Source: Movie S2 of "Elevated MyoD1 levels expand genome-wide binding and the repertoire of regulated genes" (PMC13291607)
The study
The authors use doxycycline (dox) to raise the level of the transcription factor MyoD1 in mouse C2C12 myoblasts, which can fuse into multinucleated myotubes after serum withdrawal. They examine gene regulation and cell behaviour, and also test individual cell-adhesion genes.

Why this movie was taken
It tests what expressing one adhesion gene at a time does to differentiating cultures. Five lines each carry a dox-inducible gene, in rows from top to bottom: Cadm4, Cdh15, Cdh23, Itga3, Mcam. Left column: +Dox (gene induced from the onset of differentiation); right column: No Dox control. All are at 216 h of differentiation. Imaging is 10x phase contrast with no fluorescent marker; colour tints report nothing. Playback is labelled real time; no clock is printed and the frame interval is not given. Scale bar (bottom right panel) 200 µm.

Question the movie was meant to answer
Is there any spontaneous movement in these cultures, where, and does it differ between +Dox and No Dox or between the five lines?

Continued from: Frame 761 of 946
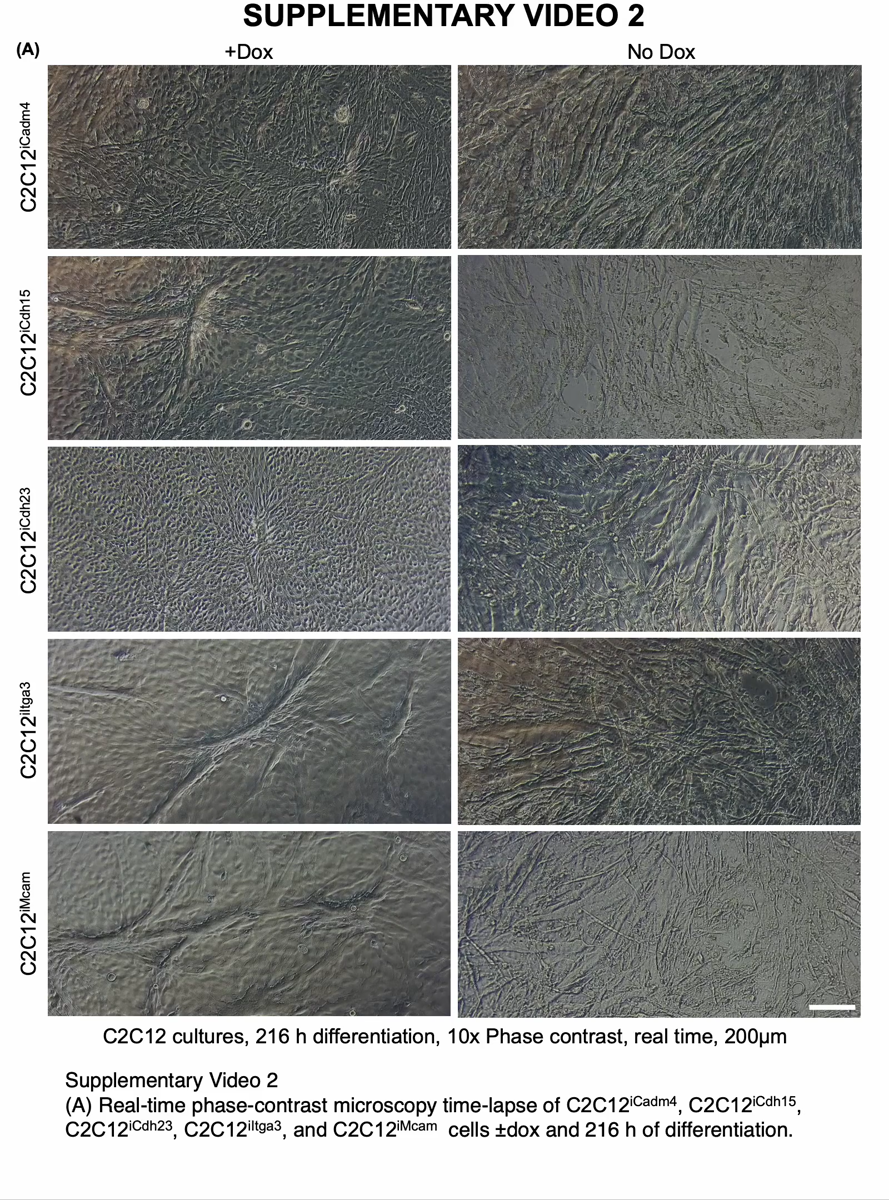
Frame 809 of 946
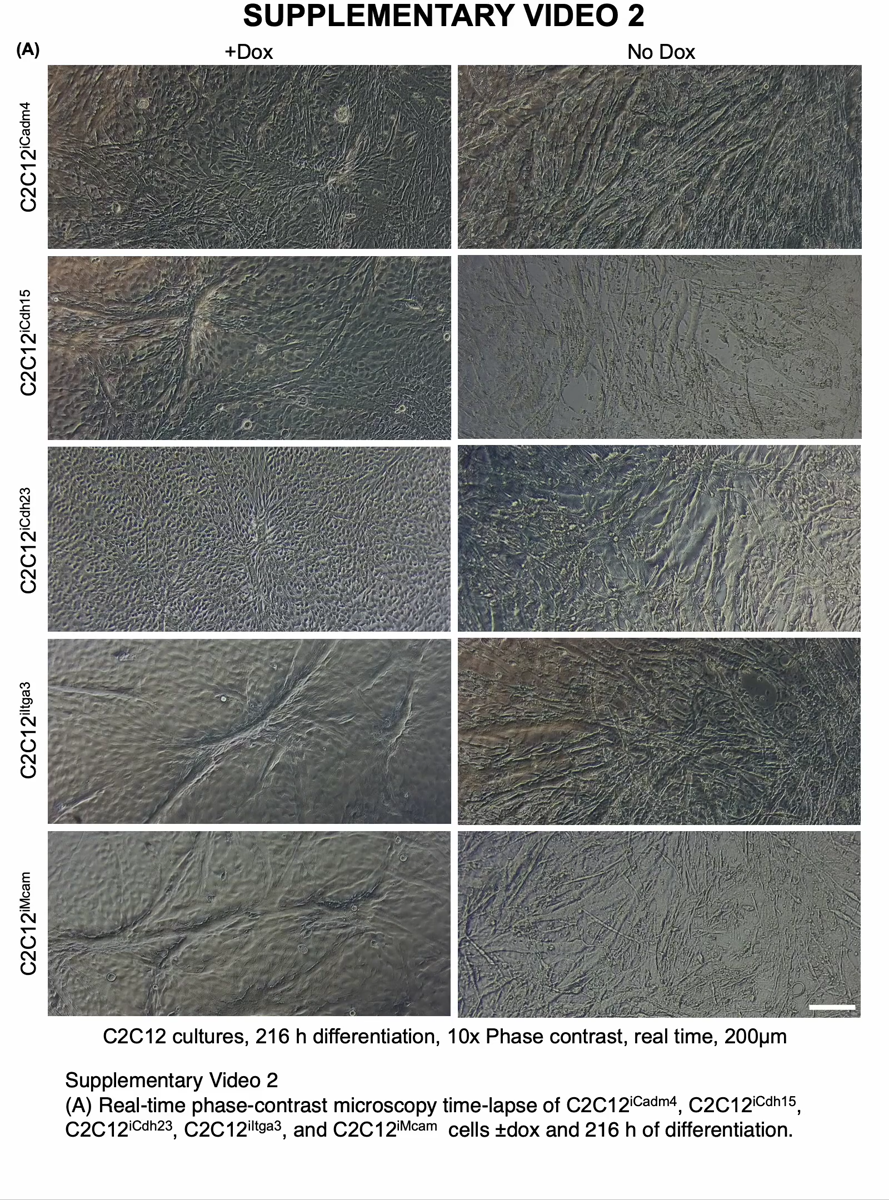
The Itga3 cord contracts three times and returns to full strength by the third, while the Cdh15 ridge contracts twice and the main Cadm4 focus and parts of the Mcam cord once each. The Cdh23 focus rests through this interval, in keeping with its slower rhythm. The No Dox fibres do not twitch.

In the Cadm4 field, the large pull centres on elongated cells that meet at the focus, and other spindle-shaped cells away from the active sites stay put. Spindle form does not by itself mark a contractile cell, because unfused myoblasts are often spindle-shaped too. The active ones presumably also have aligned sarcomeres and a calcium release triggered by membrane firing. Alignment at a meeting point could help by letting several myotubes pull in the same direction, making their shortening easier to see.

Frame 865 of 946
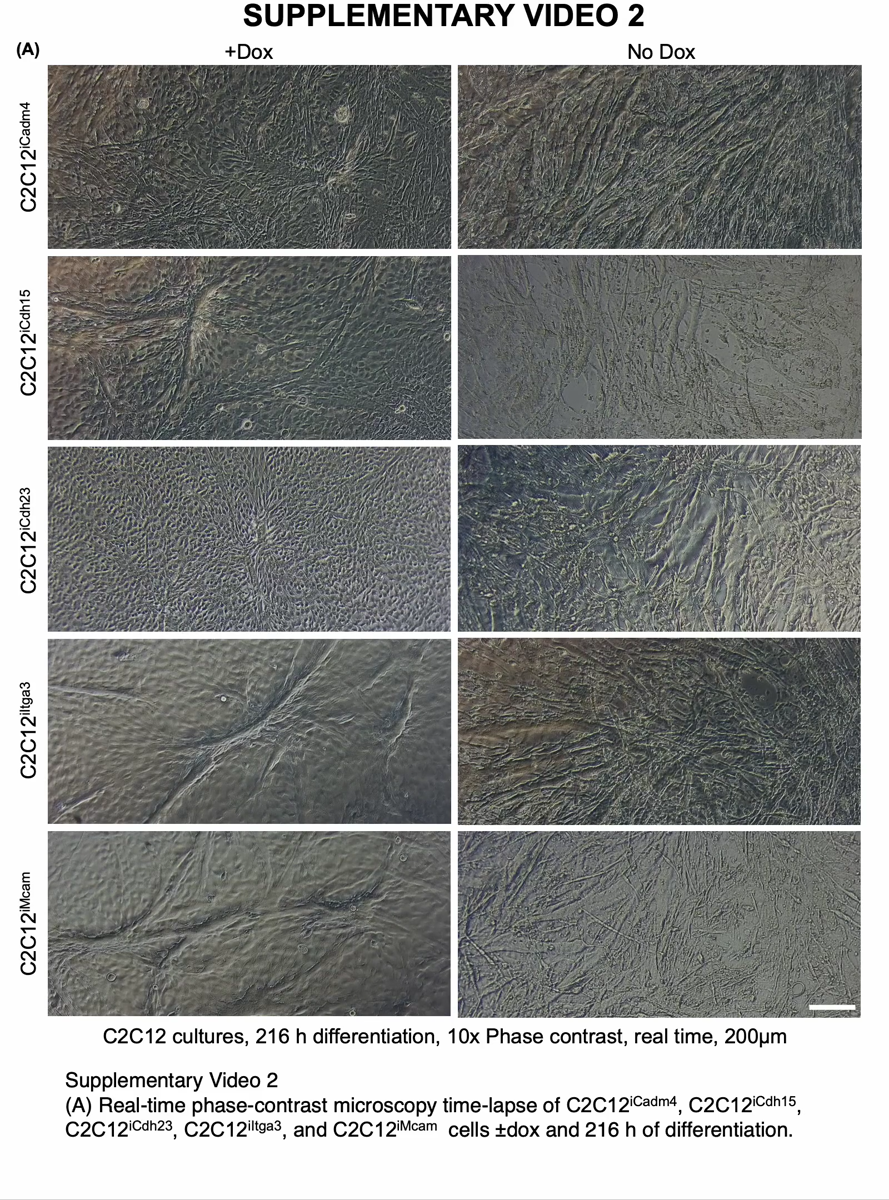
The main Cadm4 focus, the Itga3 cord and three parts of the Mcam cord each contract twice, the Cdh15 ridge once, and the Cdh23 focus once with a brief pull a little over half its usual size. The No Dox fibres show none.

The cause of the contrast is not settled by this movie. All five lines received dox and all five twitch with it, yet no dox-treated line without a transgene is shown. In other cells, doxycycline impairs mitochondrial translation and shifts metabolism (PMC3669316). That would not obviously make myotubes twitch, so induction of the adhesion genes is the likelier cause, but the drug remains an untested one. The different forms of the active sites, such as the Cdh23 focus and the Itga3 cord, more probably reflect the gene or line.

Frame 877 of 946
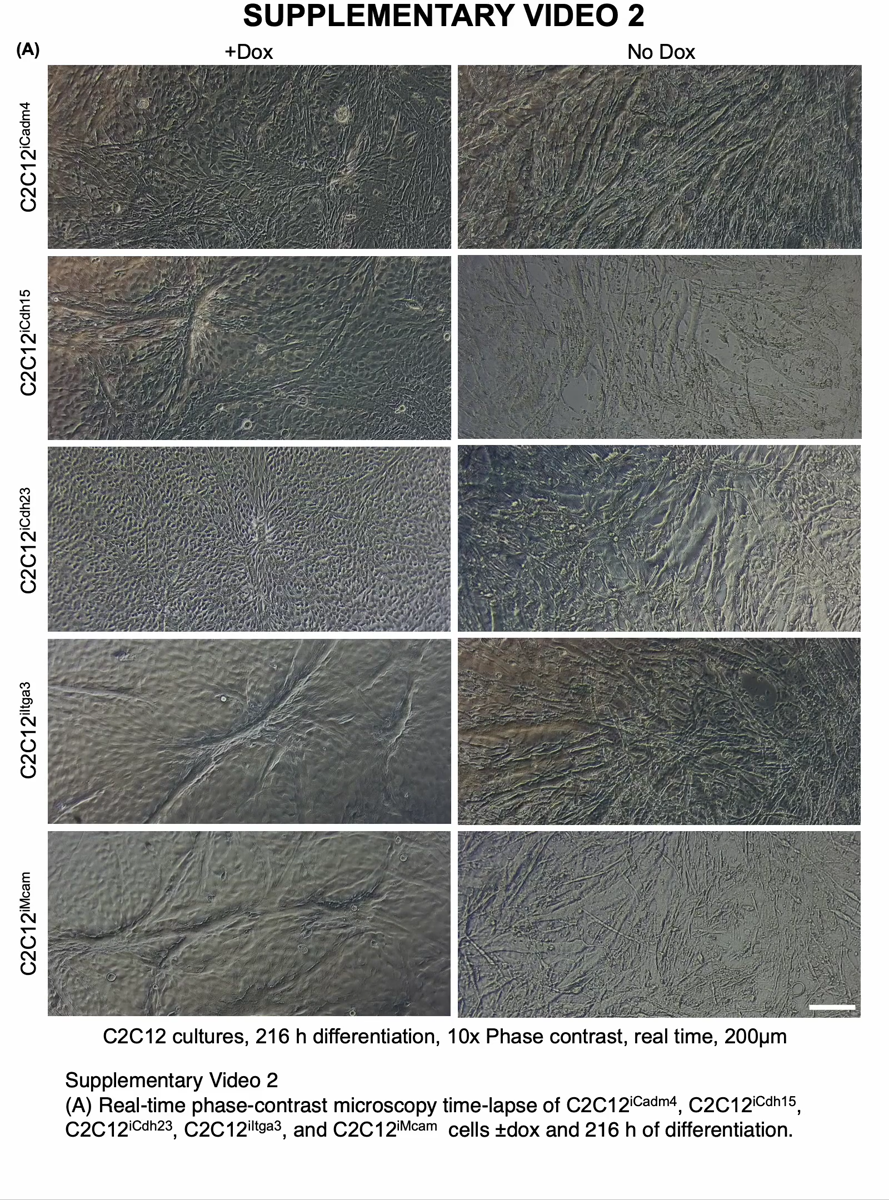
The Cdh23 focus and the Cdh15 ridge start contracting in this very short interval, as does part of the Mcam cord, while the main Cadm4 focus completes a contraction and relaxes. A pull that rises within a few frames and may last only about a dozen is easily overlooked when frames far apart are compared, because the tissue is so often back at its resting position.

The rounded cell and the neighbouring strand lie on opposite flanks of the Itga3 cord, and neither is drawn toward it, so its pull runs mainly along its own length. The No Dox fibres keep their courses. Even a stretch this short catches several +Dox sites moving and no No Dox site.

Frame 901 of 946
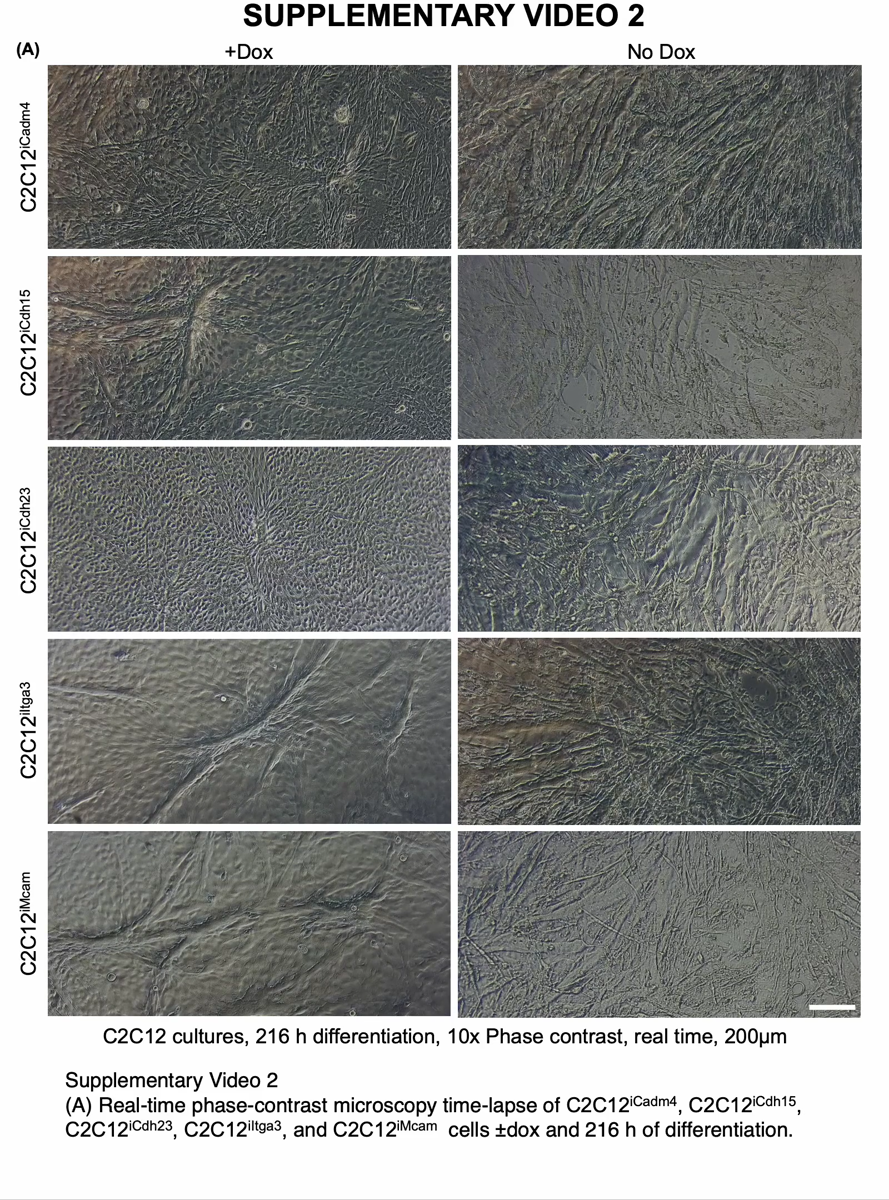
The main Cadm4 focus, the Itga3 cord and two parts of the Mcam cord contract once each, while the Cdh23 focus and the Cdh15 ridge relax. No No Dox fibre moves.

The lines now have recognisably different tempos. The Itga3 cord contracts about every 22 frames, the parts of the Mcam cord about every 28-35, the Cdh15 ridge and main Cadm4 focus about every 35, and the Cdh23 focus about every 80. At 30 frames a second, these would be roughly 0.7, 1, 1.2 and 2.6 seconds, though the true interval is not given. Such rates are slow and uneven enough to suggest spontaneous firing of individual myotubes or coupled bundles. Tempo varies between sites in one dish as well, so it cannot be credited to the induced gene from one field per line.

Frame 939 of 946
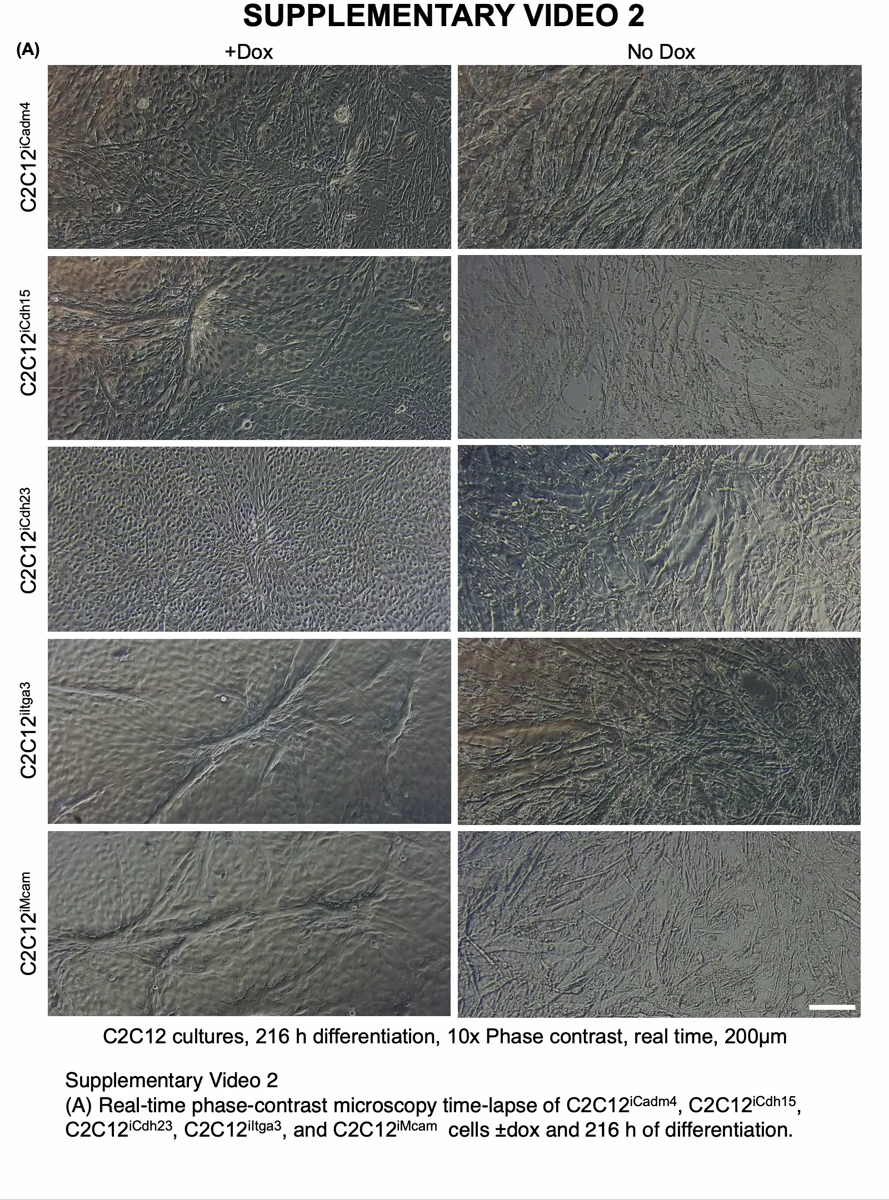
The +Dox cultures twitch to nearly the end of the movie: the main Cadm4 focus once, the Cdh15 ridge, the Itga3 cord and one end of the Mcam cord twice, with the Cdh23 focus resting between beats. No fibre in the No Dox fields shortens and recoils.

Spontaneous movement is therefore present with dox in all five lines and not detected without it. It is confined to foci, ridges and cords of elongated cells, and the short-celled sheet around them is mostly passive. Long, myotube-like shape without dox did not predict contraction. The induced genes probably helped some cells join into bundles mature and excitable enough to twitch, while most of the sheet did not, but sarcomeres, calcium and fusion are not shown. A No Dox twitch smaller than about 1 µm could have escaped notice.

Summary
Differentiating C2C12 myoblasts align, adhere and fuse into myotubes. To twitch, a myotube needs aligned sarcomeres and calcium release coupled to membrane firing. By frame 1, after 216 h, the cultures had already taken different forms. Without dox they held many long, myotube-like fibres, crowded in Cadm4 and Itga3 and sparser in Cdh15 and Mcam. With dox they formed mostly sheets of short cells: Cadm4 kept spindle cells meeting at a focus, Cdh15 cells met at a ridge, Cdh23 cells radiated from a focus, and cords crossed the Itga3 and Mcam sheets. Between frames 1 and 939, all five of these +Dox structures contracted again and again. Each pull peaked within a few frames, typically lasted about 10-20 and recoiled fully, shifting cells by about 10 µm at the main Cadm4 focus and 3-6 µm elsewhere. Overall architecture did not change, and no No Dox fibre was seen to twitch. The speed, recoil and confinement to a few structures fit twitching myotubes, not slow remodelling or vibration of the dish.

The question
Yes. Spontaneous movement occurs with dox in all five lines and is not detected without it. It lies at the Cadm4 focus and smaller sites in that sheet, the Cdh15 ridge and a distant second site, the Cdh23 focus, the main Itga3 cord, and several parts of the Mcam cord and its side strands. Typical intervals are about 22 frames for Itga3, 28-35 along the Mcam cord, 34-36 for the Cdh15 ridge and main Cadm4 focus, and 80 for Cdh23; at 30 frames a second these would be roughly 0.7 to 2.6 seconds, but the true interval is not given. Without dox, only drifting particles, slow drift and whole-field shifts appear, so any twitch there must be rare or smaller than about 1 µm. One field per line cannot rank the five genes.

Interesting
First, fewer long fibres went with more movement: the fibre-rich No Dox fields were still while the short-celled +Dox sheets twitched. Adhesion may help a minority of cells mature, align or couple into excitable bundles, but dox itself could contribute. I am confident of the contrast and unsure of its cause. In the paper's MyoD1 movie, the +Dox culture also twitches and its control does not, which does not separate gene from drug. Dox-treated cells without a transgene, with myosin heavy chain and α-actinin staining, would test it.

Second, the contractions are organised as independent units. The two halves of the Cdh23 focus move toward each other in lockstep and the Itga3 cord moves nearly as one, but separate sites in the Cadm4, Cdh15 and Mcam fields keep their own rhythms. Fusion into long myotubes or electrical coupling could each join a unit. I am confident of the timing and unsure of the mechanism. Calcium imaging with a gap-junction blocker, and a dye or membrane label to trace fusion, would test it.

Third, the still No Dox fibres may lack working sarcomeres or only the excitation to use them. In other work, C2C12 myotubes rarely contract robustly on their own under conventional conditions (PMC4650824), so either is plausible. Pacing the No Dox cultures electrically would separate these: fibres that then twitch have the machinery and lack the trigger. Fibre density also differs among the No Dox fields, perhaps from clone, plating or leaky expression, so matched plating would be needed.

